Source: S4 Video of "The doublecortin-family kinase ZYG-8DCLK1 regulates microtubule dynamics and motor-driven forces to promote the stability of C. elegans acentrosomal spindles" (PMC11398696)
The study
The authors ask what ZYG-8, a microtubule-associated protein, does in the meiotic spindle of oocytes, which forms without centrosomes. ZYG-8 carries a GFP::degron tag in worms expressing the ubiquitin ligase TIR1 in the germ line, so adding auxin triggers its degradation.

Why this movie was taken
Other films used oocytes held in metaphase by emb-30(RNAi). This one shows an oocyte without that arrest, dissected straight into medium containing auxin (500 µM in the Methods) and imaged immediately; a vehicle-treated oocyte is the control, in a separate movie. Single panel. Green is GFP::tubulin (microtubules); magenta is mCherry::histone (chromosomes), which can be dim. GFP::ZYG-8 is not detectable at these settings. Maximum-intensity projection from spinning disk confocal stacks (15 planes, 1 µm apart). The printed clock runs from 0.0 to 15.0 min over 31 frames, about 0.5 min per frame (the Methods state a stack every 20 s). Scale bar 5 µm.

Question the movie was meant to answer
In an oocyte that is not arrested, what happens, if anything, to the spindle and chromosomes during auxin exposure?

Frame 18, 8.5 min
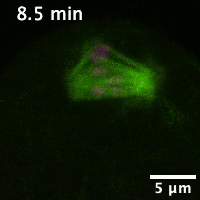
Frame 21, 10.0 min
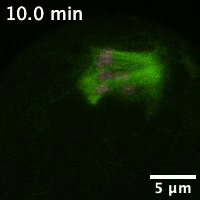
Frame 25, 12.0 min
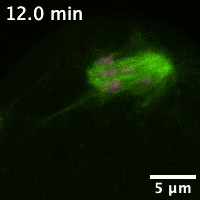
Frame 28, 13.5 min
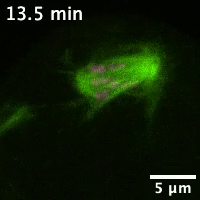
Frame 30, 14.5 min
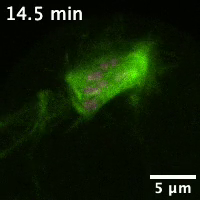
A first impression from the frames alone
An off-axis pole-like point appears to turn into an end-face band and then a long cytoplasmic bundle. Seen: tubulin gathers into a knob at the weaker end's deep corner at 10.0 min. The knob shrinks by 10.5–11.0 min while a thin straight band forms across the end face. At 11.5 min that band curves continuously into the bundle that reaches about 7 µm into the cytoplasm at 12.0 min. The bundle is dim by 13.0 min. Inference: these may be one set of microtubules that first focused off axis, then peeled from the pole and slid or grew outward. That would be a specific failure, loss of lateral hold at a pole, rather than general splaying. A bundle rotating into the stack could mimic it.

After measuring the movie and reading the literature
Spindle corner bump and tail seem separate structures
In one worm egg cell treated to remove the ZYG-8 protein, a bright bump at one end of the chromosome-separating spindle and a long microtubule tail soon after are both real, but in two of the three key frames they appear side by side, so the bump probably did not turn into the tail.

The first reader proposed that, while ZYG-8 is being removed, microtubules at the weaker end of this oocyte spindle gather in an off-axis knob, form a band across the end, and then leave as a tail. The test that would settle it, marking the knob's tubulin and following it, cannot be run on this movie. What can be asked is whether the three features are ever seen apart.

All three exist. Green in the knob's box jumps from about 3,000 to 12,800 units at 10.0 min and then declines. The tail reaches 3.9 µm at 11.0 min and 7.2 at 12.0, falling to 2.2 at 13.0, and stays 5.0-7.3 µm at 12.0 min over four thresholds.

They are seen apart in two of three key frames. At 11.0 min the band and the knob's remnant are separate peaks in 4-6 of 10 pixel rows, while a tail already leaves from the outer face. At 12.0 min the tail and a knob-side line are separate in 6-8 of 12 rows. Between them, at 11.5 min, only 0-1 of 14 rows shows two peaks, so everything merges in that frame and the reader's reading of that still was fair. Thus the full chain is unsupported rather than excluded; the last step, a band bundle swinging out, remains possible. Flat projections 30 s apart cannot separate that from growth or rotation. I first thought the knob was a pole corner turning into view, but equally large turns occurred earlier without one like it.

A chromatin-free tubulin mass also enters from the left, and the fading tail points to it. It appears after the tail, so it does not explain its start, but a cytoplasmic bundle touching the pole is a serious rival.

In S2, the one other acute-depletion movie of a bipolar spindle opened, long bundles flare from both poles, and one lies in the cytoplasm before contact; none of its 31 frames shows the knob-to-tail chain. Two vehicle movies stay below 4 µm, though one is arrested and the other at a later division. A control spindle in Fig 2C has cytoplasmic fibres too, so cause by ZYG-8 loss is untested for this tail.

The paper reports splaying, bending and split poles, and its figure of this oocyte stops at 11.0 min. Acute ZYG-9 loss gives the nearest published picture. I read this as general splaying plus cytoplasmic bundles at an unfocused pole (inference, about 65%): an ordinary instance, seen once.

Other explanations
1. One microtubule set passes knob to band to tail (the reader's chain): about 8%. For: order, same corner, merging at 11.5 min. Against: separate peaks at 11.0 and 12.0 min; 0 of 31 frames of S2 show it. Turnover half-times at poles, 11.3 s in controls and 60 s after long-term depletion, would by my arithmetic leave at most about 25% of the same tubulin after 2 min, though bundles could persist by exchange.
2. The band alone swings or slides out as the tail: about 15%. For: continuity at 11.5 min. Against: a tail of 2-4 µm already existed at 11.0 min beside a straight band. Frames 30 s apart cannot tell sliding from growth.
3. A cytoplasmic bundle touches the corner: about 30%, overlapping the best explanation. For: faint streak at 10.0 min, the incoming mass, the S2 bundle that precedes contact, cytoplasmic fibres around a control spindle in Fig 2C. Against: the mass appears only from 12.0 min, after the tail, and the tail is brighter near the spindle at 11.5 min.
4. A bundle rotating into the stack: cannot be excluded.
5. Noise, display or repeated frames: under 3%; no repeated frames, steady background, reach holds over four thresholds.

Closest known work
Nearest: PMC9757581 (passages opened): acute ZYG-9 loss in oocytes; ASPM-1 and tubulin come off poles, bundles splay outward; different protein. PMC11398696 (source; passages and Figs 2, 3, S3 opened): same condition, splayed bundles and extra poles, no account of the tail. PMC8963883 (passages opened): acute dynein loss splays poles; in monopoles bundles are ejected into cytoplasm. PMC11288632 (passages opened): cytoplasmic microtubules occur throughout normal meiotic embryos and rise at the cortex after katanin or kinesin-13 loss; ZYG-8 not tested in the passages read. PMC10775986 (passages opened): meiotic spindle bending after crosslinker loss. PMC7571700 (passages opened): small, few astral microtubules may meet cortical ones. PMC9851561 (passages opened): zyg-9 and tac-1 mutants have more spindle- and cortex-associated microtubules. PMC4576866 was not available. Left as new: only a single transient tail of about 7 µm from one pole corner, an instance of known splaying.

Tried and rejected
Spindle rotation as the specific cause of the knob: demoted, because axis steps just as large happened earlier without a knob like this one that I saw. Corner brightness by axis sector did not isolate the knob. Mass balance is uninformative: the tail strip moves between about -400 and 5,200 and was already 3,300 at 9.0-9.5 min, before any tail there, while total spindle green rises from 315,000 to 387,000. A claim that the strong end flares equally was dropped: its reach, 2-4 µm, is no larger than at 8.5 min (4.1 µm). The vehicle comparison is rough: S3 has a polar body, so is at a later division; S1 is arrested. The reach metric detects positives (tail 5.4 µm, S2 8-12 µm), but is inflated in main at 14.5-15.0 min by the incoming mass.

